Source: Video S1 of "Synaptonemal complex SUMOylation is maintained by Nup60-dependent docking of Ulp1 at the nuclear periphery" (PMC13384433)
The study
The authors ask whether proteins of the nuclear pore basket, including Nup60, affect meiosis in diploid Saccharomyces cerevisiae (SK1 strain), comparing wild type with basket mutants such as nup60Δ.

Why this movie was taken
It is one of a pair following meiotic progression in single live cells, one per genotype. Judging by file order this is probably the wild-type cell, but the frames carry no genotype label, so nup60Δ is not excluded. Green is Zip1-GFP, a synaptonemal complex protein; magenta is Spc42-mCherry, which marks spindle poles. Single panel, cropped on one cell, with parts of neighbours at the edge. Cells were in sporulation medium in a microfluidic plate at 30°C, imaged every 15 min starting after 1 h in that medium; 73 frames, no clock printed. Widefield fluorescence, 60x objective. Scale bar 2 µm.

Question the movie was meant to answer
How do the amount and pattern of the Zip1 signal, and the number and position of the Spc42 dots, change over time in this cell?

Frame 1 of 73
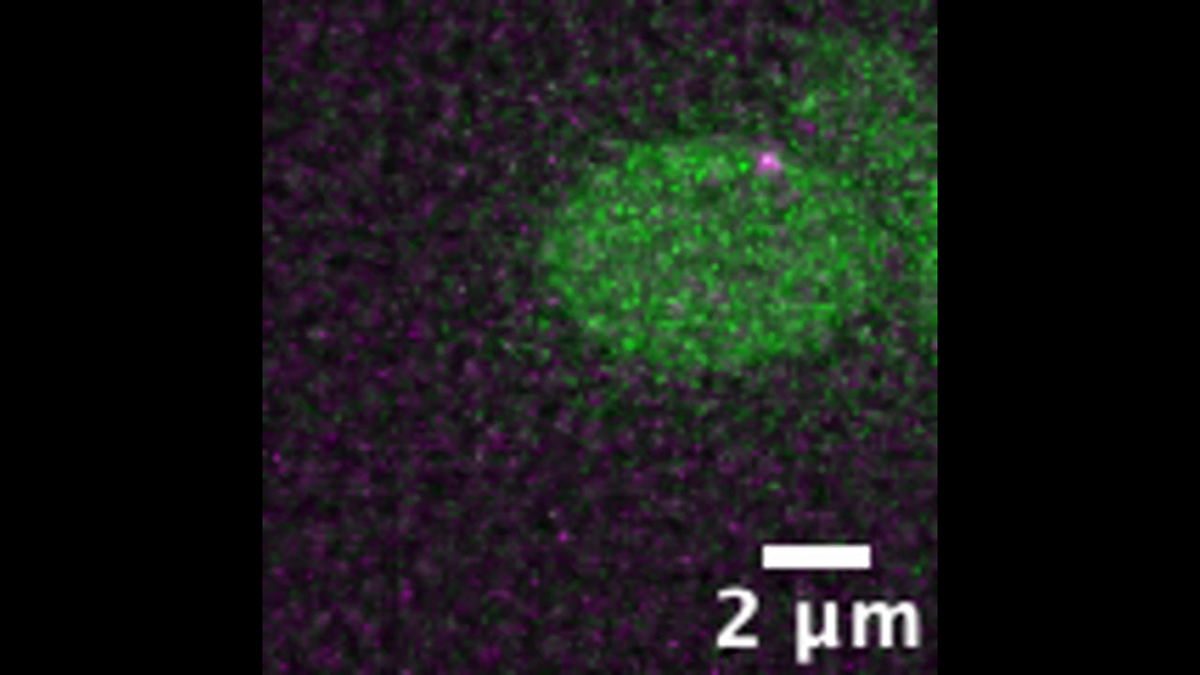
This diploid yeast cell has been starved for about an hour and is probably still at the threshold of meiosis, before any visible chromosome pairing machinery has formed. Its single Spc42 focus marks the spindle pole body, the microtubule-organizing centre set into the nuclear envelope, so it also tells us that the nucleus reaches close to the cell edge there. One dot means either one unduplicated pole or two duplicated poles still lying side by side, too close for widefield optics to separate.

Faint, grainy green signal fills the whole cell, about 6 by 4 µm, with no brighter nucleus. It is therefore probably mostly autofluorescence, with little or no Zip1-GFP yet.

In other work, starvation switches on Ime1, which drives early meiotic genes including ZIP1. Zip1 then enters the nucleus and assembles between paired homologues as the central region of the synaptonemal complex while recombination proceeds. At prophase exit, Ndt80 activates the next programme: Zip1 is lost, the poles separate for meiosis I, and reduplication gives four for meiosis II. Zip1 thus times prophase, and Spc42 counts divisions. The experiment asks whether losing basket proteins such as Nup60 alters this sequence; genotype cannot be read from this frame.

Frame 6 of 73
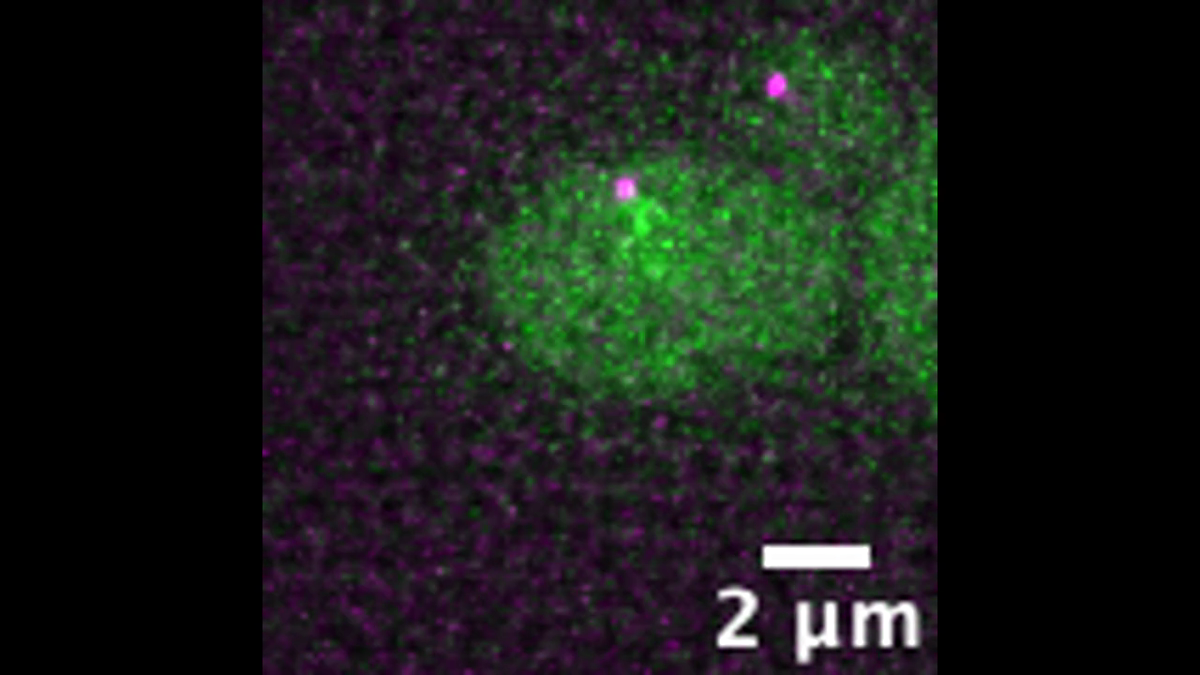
The cell has probably entered early meiotic prophase: Zip1-GFP is starting to accumulate in the nucleus about 75 minutes after the first frame. A small bright spot beside the spindle pole 15 minutes ago, barely above the noise, is now a patch reaching roughly 0.5–1.5 µm inward from it, over the still diffuse cell-wide signal.

That position fits the premeiotic nucleus. In other work, centromeres cluster near the spindle pole body and early Zip1 binds them before synapsis, so this patch is probably centromeric Zip1. A small aggregate (polycomplex) or the first short synaptonemal complex stretches could look similar; no threads are resolved yet.

Spc42 remains one focus, so the poles have not separated. It has brightened, perhaps through added Spc42, pole duplication or better focus. It has also shifted from near one end of the cell toward the middle of its long side, consistent with the nucleus moving or turning.

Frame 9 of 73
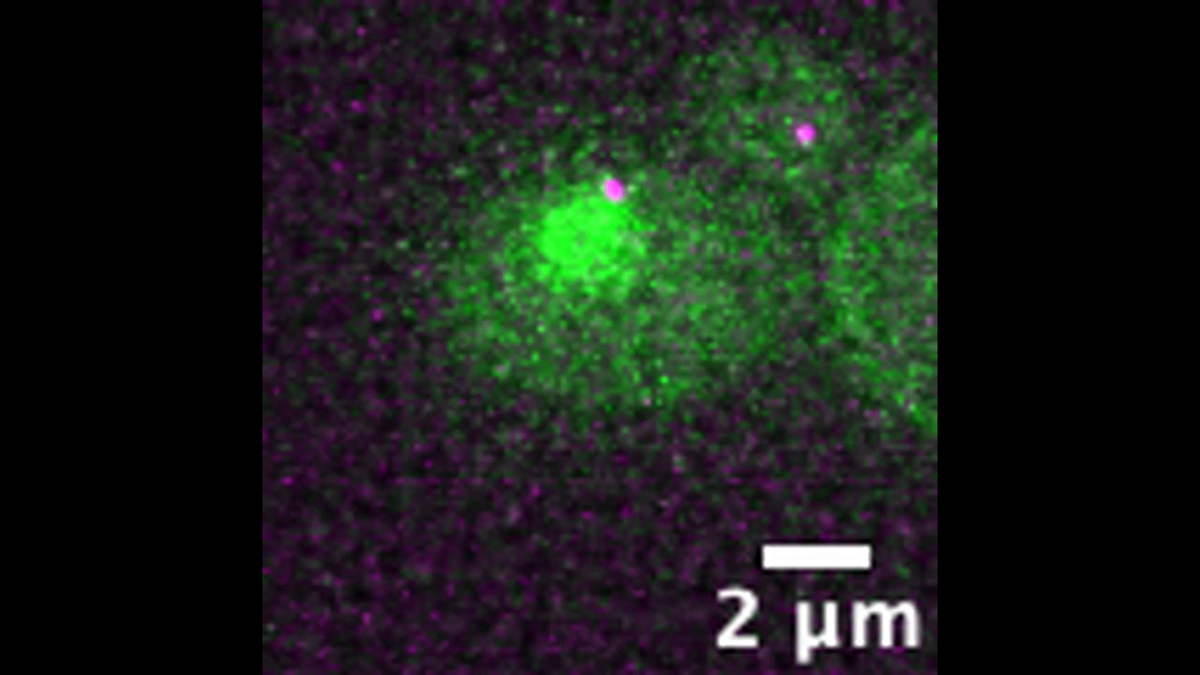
The cell is now strongly loading its nucleus with Zip1, probably because early meiotic genes are fully on and Zip1 is spreading from centromeres onto chromosome arms. Over 45 minutes the patch beside the spindle pole broadened into an uneven domain about 1.5–2 µm across. It then brightened sharply in the last 15 minutes, far above the cytoplasm. A neighbouring cell shows no such rise, so this is this cell's own meiotic timing rather than a general change in brightness.

Such a broad domain makes a lone polycomplex less likely. It does not prove synapsis: the near-saturated signal shows no threads, and unassembled nucleoplasmic Zip1 may contribute.

Spc42 remains one focus at the domain's edge, as expected for a pole in the nuclear envelope before separation. It moved inward and then back toward the cell edge, changing sides of the Zip1 mass, so the nucleus is probably turning as well as shifting. Actin-driven prophase chromosome movements could contribute, but 15-minute sampling cannot resolve them.

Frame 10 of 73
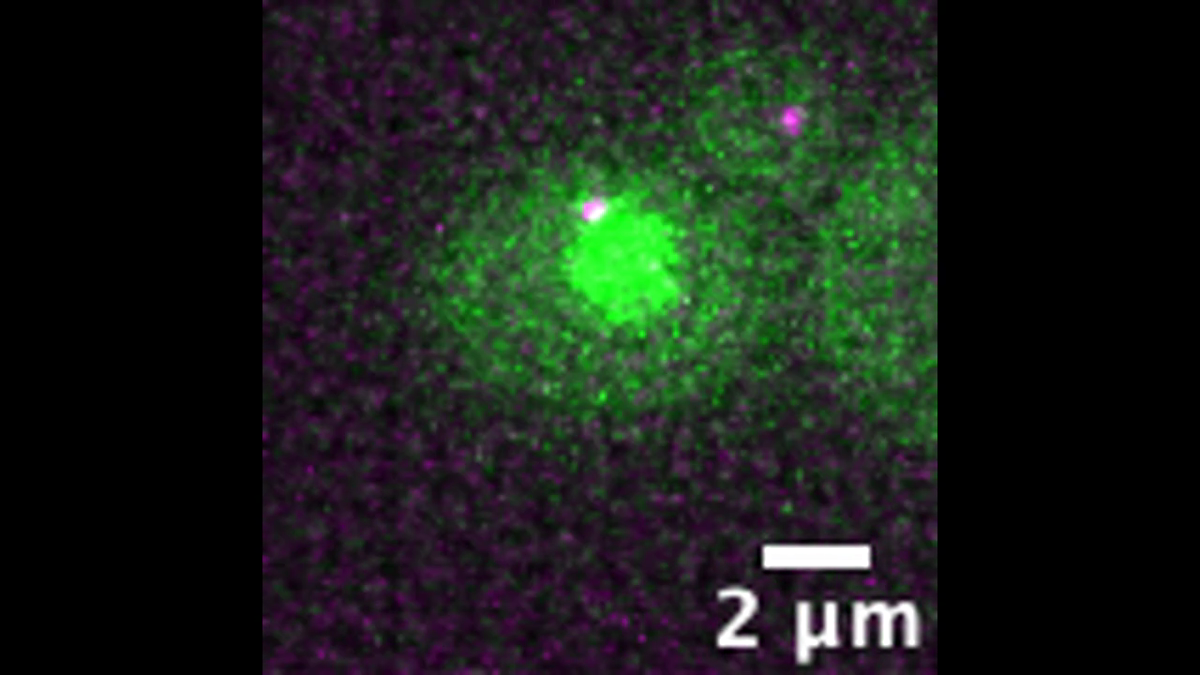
Zip1 is still accumulating quickly, and it now probably occupies most of the chromosome-filled nucleus. In 15 minutes the domain has grown from about 1.8 to just over 2 µm across, and its fainter, grainy side has filled in to nearly uniform brightness. The surrounding cytoplasm stays dim, so newly made Zip1 is being imported and held in the nucleus, probably by binding chromosomes. The slightly lobed outline hints at chromosome-bound protein rather than a purely soluble pool, but the clipped signal hides any threads, so the extent of synapsis remains open. The neighbour still shows no comparable nuclear Zip1.

Spc42 remains one focus, consistent with prophase before pole separation. The Zip1 mass moved nearly 1 µm toward the cell interior while the pole went the other way along its border, swinging roughly 60° around it. This supports further nuclear turning, although pole movement within the envelope could contribute. The pole's partial overlap with Zip1 may be only projection in widefield.

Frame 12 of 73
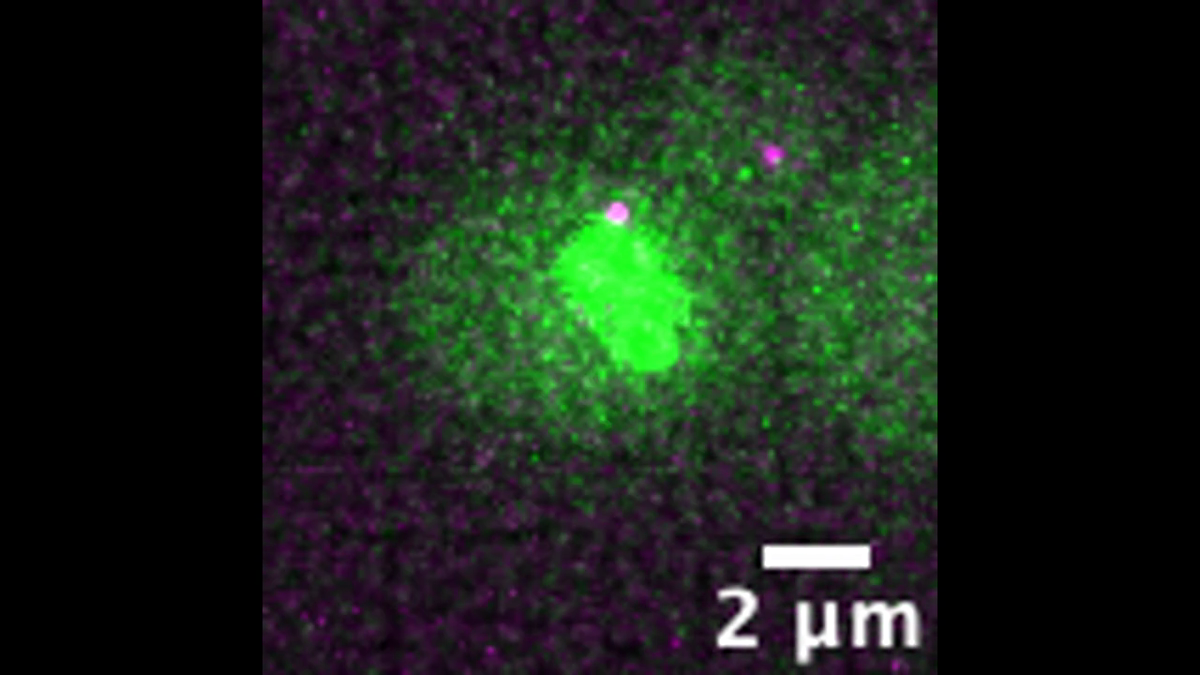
The cell remains in meiotic prophase with its nucleus full of Zip1, and the nucleus is probably now being deformed as well as turned. The Zip1 domain first rounded to about 2.2 µm, then within 15 minutes stretched to about 3 by 1.9 µm, with a blunt lobe opposite the pole. In other work, actin cables pull telomeres through the nuclear envelope in mid-prophase, moving chromosomes and distorting the nucleus, which could produce this shape. The lobe could instead be a Zip1 polycomplex or a tilted view. Because the outline briefly became smooth and round, its lobes in the last note were weak evidence for chromosome binding. Clipping still hides any synapsed threads.

The pole swung roughly 75° around the domain and then partly back, which suggests back-and-forth motion rather than steady rotation. Its focus looked briefly elongated but is again one compact dot, so the poles have not lastingly separated. The neighbour still lacks a Zip1-filled nucleus; a tiny spot near its pole is seen only once.

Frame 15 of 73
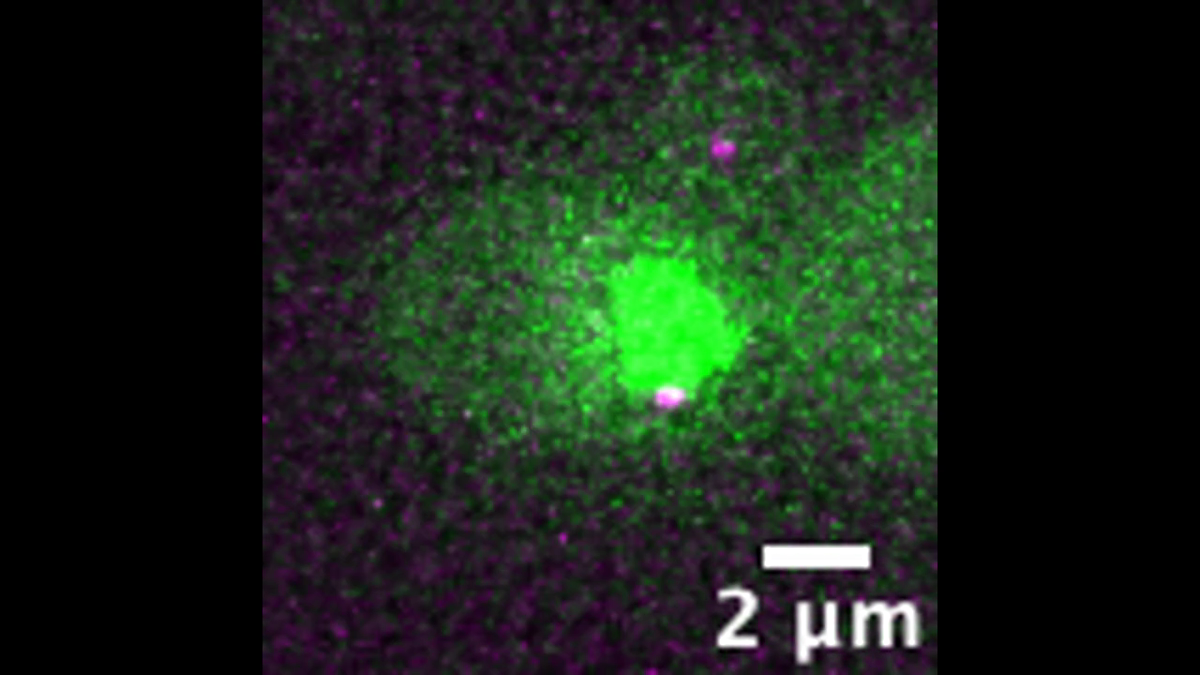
The cell is still in meiotic prophase about 4.5 h into sporulation medium: Zip1 continues to fill the nucleus and the poles have not clearly separated. The elongated Zip1 mass rounded up within 15 minutes, lengthened again to roughly 3.3 by 2.5 µm at the next time point, and is now an angular, nearly round body about 2.5 µm across. The blunt lobe was therefore more likely a passing distortion or tilt than a stable polycomplex. Such repeated, reversible reshaping fits cytoskeletal pulling on the nucleus, but changes in focus or tilt could contribute.

The pole moved partway around the Zip1 border, went undetected for one time point, probably out of focus or hidden behind the nucleus, and reappeared on nearly the opposite side. The Zip1 mass shifted roughly 1 µm, so substantial nuclear turning is likely, though its path is unknown. The Spc42 focus looks widened, but so does the neighbour's, so this is weak evidence for pole separation. Clipping still hides whether Zip1 is assembled into threads. The neighbour still lacks nuclear Zip1, and its tiny spot did not persist.

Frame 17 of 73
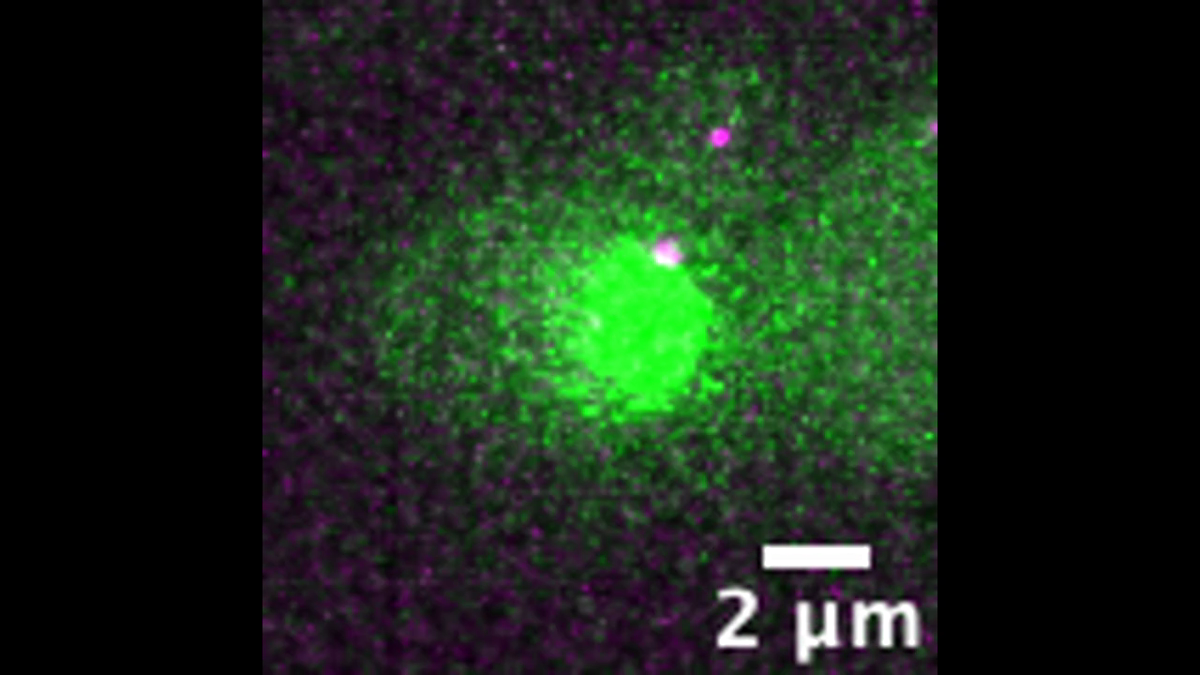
The cell remains in meiotic prophase at about 5 h in sporulation medium, and its nucleus is probably still gaining Zip1. The Zip1 domain widened from about 2.5 to 2.8 µm, then lengthened to roughly 3.2 by 2.5 µm, with a blurrier edge and a brighter surrounding haze. Continued synthesis and import, with loading onto chromosomes, would explain this. Because the signal is clipped, however, a brighter nucleus also spreads blur and looks larger, so true nuclear growth is uncertain. Zip1 shows no sign of the loss expected at prophase exit.

The spindle pole shifted only about 30° around the Zip1 border in the first 15 minutes, then appeared about 140° farther around in the next. Such uneven movement again suggests episodic nuclear turning, probably cytoskeleton-driven, although its path is unseen. Spc42 stays a single focus and now looks rounder, so the earlier widening was not the start of pole separation. The neighbour still lacks nuclear Zip1.

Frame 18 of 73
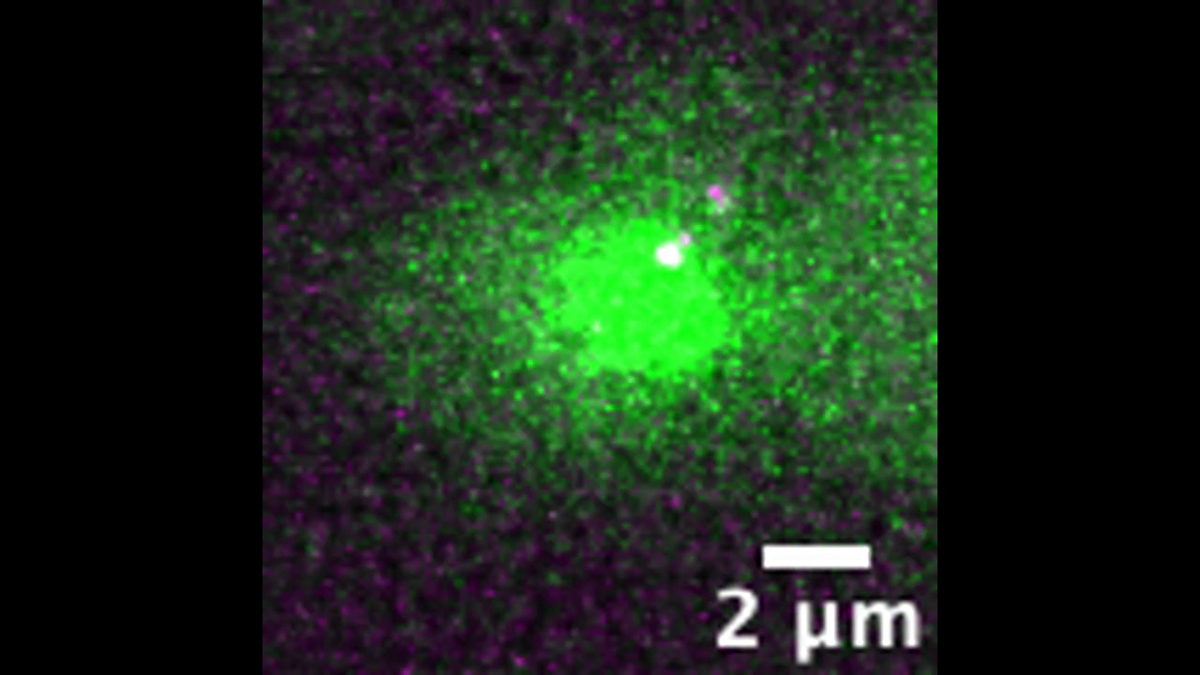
The cell is still in meiotic prophase at about 5¼ h, with Zip1 retained in a nucleus that seems to be changing shape more than turning. The long axis of the Zip1 domain has swung by about 60°. The domain is now about 3.3 by 2.8 µm, slightly larger than before, and has shifted about half a micrometre toward a pole that barely moved. Cytoskeletal pulling or tilting of the nucleus would explain this. Further Zip1 loading may contribute, though blur around the clipped signal could enlarge the outline.

Spc42 now shows a bright dot with a much fainter satellite about 0.4 µm away. This could be two duplicated poles becoming resolvable, but the same pole moving during acquisition could look similar. With Zip1 undiminished and no second pole of comparable brightness, it is not yet evidence for meiosis I separation.

The neighbour's pole has moved about 1 µm closer and also has a faint companion, partly in the Zip1 channel. Early centromeric Zip1 is possible, but its nucleus remains unfilled.

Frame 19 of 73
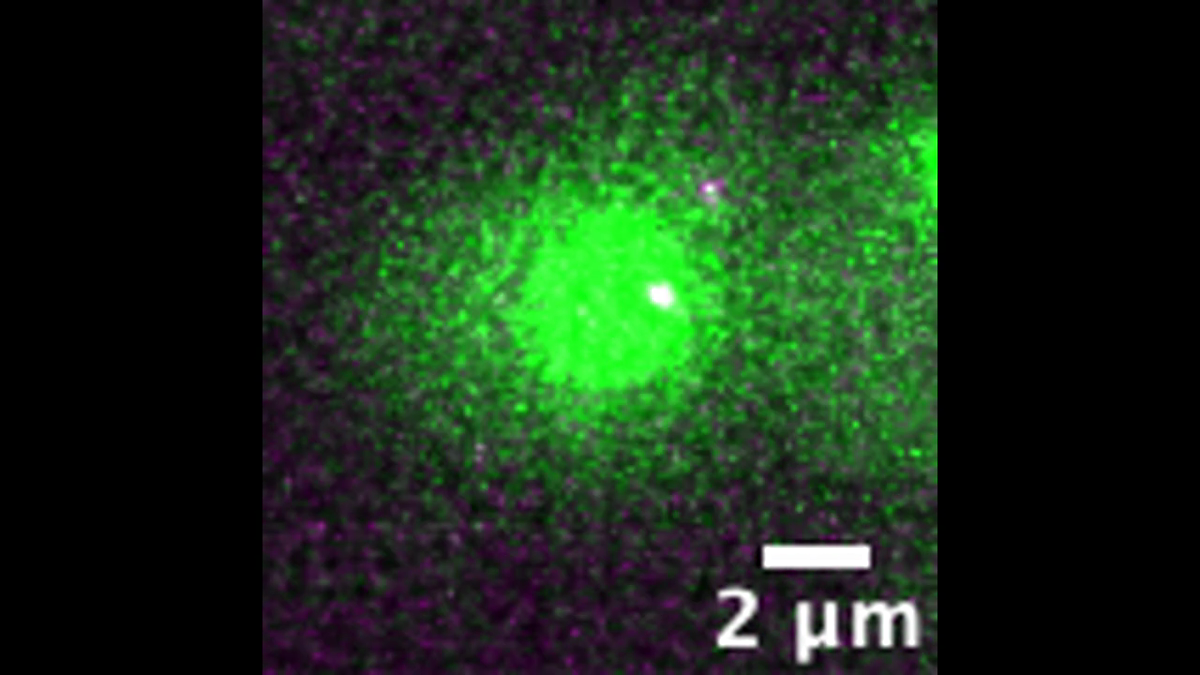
The cell remains in meiotic prophase at about 5.5 h, with a Zip1-filled nucleus that has rounded up and is still turning. In 15 minutes the Zip1 domain went from about 3.3 by 2.9 µm to nearly round, roughly 3.4 µm across, and the haze around it strengthened. More Zip1 is probably accumulating, though blur from the clipped signal exaggerates its size. There is no sign of the Zip1 loss expected at prophase exit.

The spindle pole swung about 50° around the Zip1 mass and now overlaps it, probably because the pole lies on the upper or lower face of the nucleus. The faint Spc42 satellite is gone, so it did not mark lasting pole separation.

A cell at the field edge now shows bright Zip1, suggesting later meiotic entry, though it could have moved into view. The dim two-channel spot assigned to the neighbour's pole lies about 4 µm from that Zip1, so that assignment is now uncertain.

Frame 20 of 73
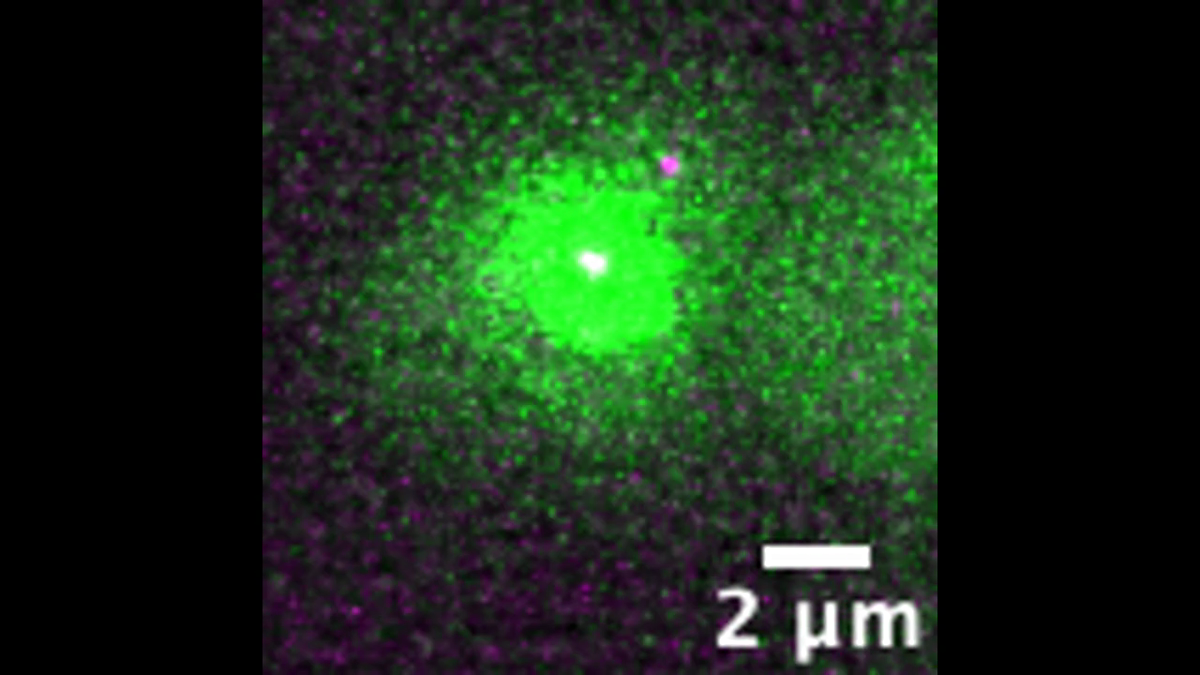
The cell is still in meiotic prophase at about 5¾ h, with Zip1 held in a nucleus that appears to keep turning. The spindle pole moved about 1.4 µm, from near the border of the Zip1 mass to almost its centre. A pole anchored in the nuclear envelope would look this way if it now lay on the nucleus's upper or lower face. The Zip1 mass is no longer round: part has a sharper edge, while a grainy shoulder extends from one side. Deformation or tilt would explain this better than Zip1 loss, since the core stays saturated.

The main Spc42 focus looks slightly lopsided, too weak a sign to count as pole separation. The second dot, about 2.3 µm away, is now compact and brighter, without its Zip1-channel signal, which weakens the centromeric Zip1 reading. With Zip1 still abundant, it is probably another cell's pole, but a separated pole of this cell is not strictly excluded.

The bright Zip1 at the field edge has vanished, so it was weak evidence for later meiotic entry.

